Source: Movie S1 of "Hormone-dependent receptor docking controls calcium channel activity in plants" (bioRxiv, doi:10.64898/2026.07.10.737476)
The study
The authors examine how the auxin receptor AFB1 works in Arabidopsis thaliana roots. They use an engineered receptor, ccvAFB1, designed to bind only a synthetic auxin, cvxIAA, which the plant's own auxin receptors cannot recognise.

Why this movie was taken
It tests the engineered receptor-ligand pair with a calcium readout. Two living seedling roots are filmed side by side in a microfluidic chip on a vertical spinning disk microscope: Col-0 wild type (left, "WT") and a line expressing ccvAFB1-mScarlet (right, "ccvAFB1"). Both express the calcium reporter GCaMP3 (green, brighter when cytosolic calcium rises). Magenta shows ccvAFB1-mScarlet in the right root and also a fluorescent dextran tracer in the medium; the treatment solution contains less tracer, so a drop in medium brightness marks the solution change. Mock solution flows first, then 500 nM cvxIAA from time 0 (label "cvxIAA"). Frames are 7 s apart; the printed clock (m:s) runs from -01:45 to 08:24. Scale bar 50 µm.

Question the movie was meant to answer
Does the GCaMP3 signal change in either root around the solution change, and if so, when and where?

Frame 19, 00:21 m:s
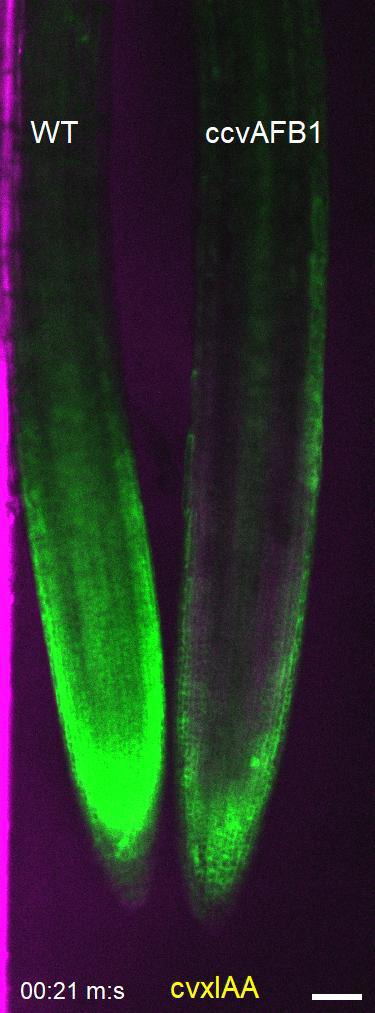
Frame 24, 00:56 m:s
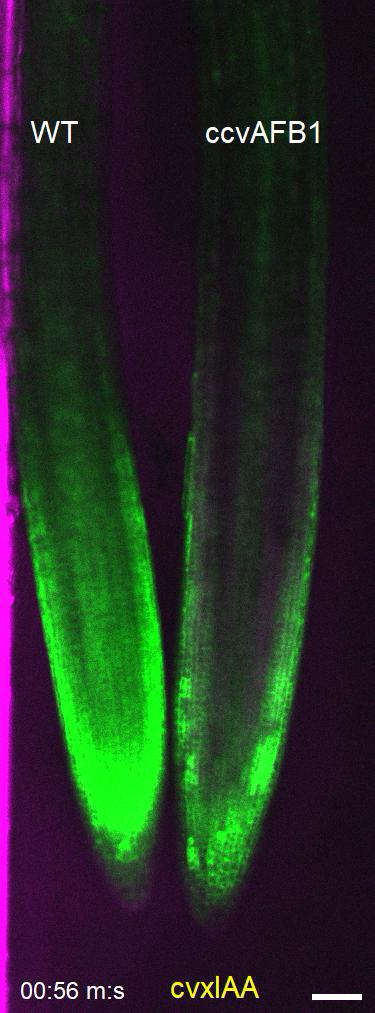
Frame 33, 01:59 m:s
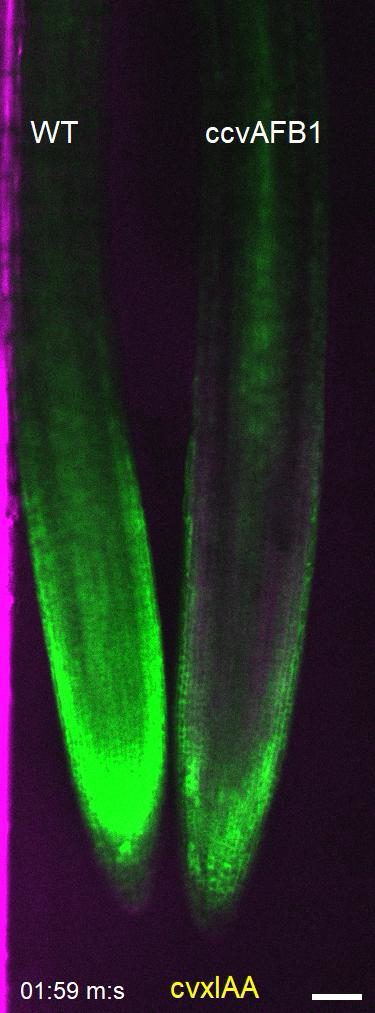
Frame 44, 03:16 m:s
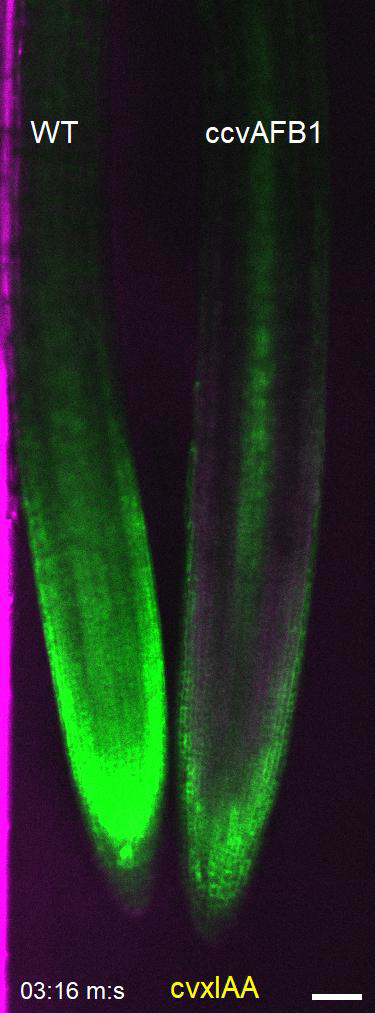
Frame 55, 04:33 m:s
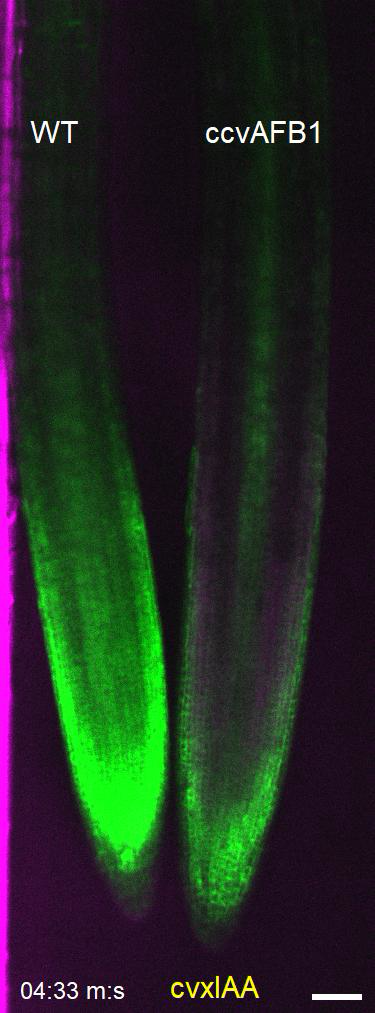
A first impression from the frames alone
The strongest core response is not where the receptor tag is most visible. Seen: ccvAFB1-mScarlet is most visible in the interior and flanks of the upper meristem and early elongation zone, whereas the strong core calcium rise begins in older tissue where the notes found no tag above wild-type background. The tagged inner meristem hardly responds. Inference: receptor abundance may not limit the response. Ligand uptake, channel content, resting voltage or a non-cell-autonomous relay could set where calcium rises. Weak GCaMP3 in the inner meristem and low tag sensitivity are the main alternatives.

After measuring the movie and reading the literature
Root core calcium rise and receptor brightness mismatch
In one root of two, the late calcium rise in the central core was strongest above the zone where the engineered receptor looked brightest, but in the second root it was not, while in both the rise travelled down the core towards the tip.

The tests this claim most needs, raw stele tag, a ratiometric sensor and tissue-restricted receptor, cannot be run on display movies. Nothing below establishes a cause.

What is seen. In the ccvAFB1 root of Movie S1 the core rises late, and both wild-type cores stay flat. The late relative rise is 0.86 in the oldest core, where no tag is resolved, 1.87 in the early elongation region, and only 0.35 in the brighter-tagged inner meristem. So the mismatch is real in this root. Two details need correcting: the absolute maximum, at y 430, already has some tag, and the inner meristem does respond, at 210-252 s.

It does not repeat. In Movie S5, made with the dAC/GC variant, the late relative rise climbs gently from 0.59 to 0.94 as tag grows. The inverse pattern is therefore present in 1 of 2 roots. My first argument from S5, a correlation of +0.92 between tag and absolute rise, was largely confounded by baseline GCaMP3; the partial value is 0.55. The narrower reading that survives is that relative response does not scale proportionally with tag in either root. That is compatible with the reader's inference that abundance is not the only limit, but a saturating response would look the same.

What does repeat, in 2 of 2 roots, is a tipward onset along the core at about 4-5 µm/s overall. The nearest paper I opened reports an auxin-triggered wave in the stele running tipwards at 4.3 µm/s. Speeds here vary along the root, and the upper S5 core is contaminated by the early outer response, so identity with that wave is inferred. Ligand arriving progressively would also fit.

Non-detection is not absence. Red sensitivity falls to about 0.7 at the top, colours cross-talk, and Fig. 1A shows the receptor in stele, dimming shootward. AFB1 is reported very high in vascular tissue. A red-loss test hints at receptor in the old S5 core but not in S1. Low baseline GCaMP3 alone does not explain the weak S1 meristem, but haze and focal plane remain open.

The paper plots calcium only from epidermal or elongation-zone tissue (Figs 1, 3, S3), and I found no mention of the core. The finding is a narrow, single-root mismatch, with a core rise that is a receptor-specific case of a known kind.

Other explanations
1. Receptor present in old core and matching response size. Presence 0.75 (Fig. 1A; S5 red excess); matching in S1 0.15, since mVenus in Fig. 1A dims shootward.
2. Relay into truly receptor-free cells. For: onset order and speed. Against: receptor absence is not shown. 0.15.
3. Ligand reaching core cells at different times or amounts. For: same onset order; the authors of the published wave note that auxin transport can occur at such speeds. No cvxIAA transport test. 0.4 as timing cause, overlapping with the best explanation.
4. Reporter or focus limits in the S1 inner meristem. Against: F0 there (24-30) is no lower than in the older core (20-26), and S5 inner meristem rises by 38-46 units. For: S5 F0 is higher (40-46), a dim S1 meristem could be haze from bright flanks, and S1 lacks the distinct inner files seen in S5. 0.3.
5. Channel content. CNGC14-GFP is enriched in transition-zone epidermis; stele not measured. 0.15.
6. Bleaching, repeated frames or whole-field drift. WT roots in the same frames are flat; no repeated frames. Below 0.05.

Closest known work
Nearest: PMC5862985 (opened). Auxin injected in a root hair triggers a calcium wave that, in the stele, runs tipwards at 1.56 cm/h. Same: tissue, direction, about the same speed. Differs: natural IAA, local injection, R-GECO1, no receptor comparison. Left as new: the rise follows activation of an engineered AFB1 alone by bath ligand (2 of 2 roots), and a comparison with tag.
PMC7048394 (opened): AFB1-mCitrine very high in vascular tissue and epidermis, absent from meristem cortex, endodermis and pericycle. Predicts receptor in core; no calcium comparison.
PMC10414970 (opened): AUX1-AFB1-CNGC14 sets transition-zone surface pH; CNGC14-GFP enriched there. Epidermis, pH.
PMC7503278 (opened): cell-type GCaMP3 lines; no auxin experiment in the passages returned.
PMC10286661 (abstract only): ATP-induced root calcium waves.

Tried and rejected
S5 tag~dF rho +0.92, used in my first draft as evidence against the mismatch, is confounded: tag~F0 is 0.90 and F0~dF 0.91; partial rho given F0 is 0.55. The late relative rise replaces it.
S5 old-core F/F0 of 1.6-1.9 includes the early outer-layer transient (half-rise 14-42 s); late-only values there are 0.4-0.6, half-rise still 36-42 s at y 180-220, so old S5 core is not clean evidence of a core response.
Block correlations over the whole root are negative for the late response in both roots (-0.52, -0.63), nominally favouring the reader, but outer layers and low F0 in upper tissue drive them. Within the S5 core, rho is 0.09.
First speed fits including the S1 meristem failed (r 0.07-0.29) by picking up the early transient; refitted in a check. Bleed-through of core green into red: none seen (20.0 to 19.5; 30.4 to 29.5).

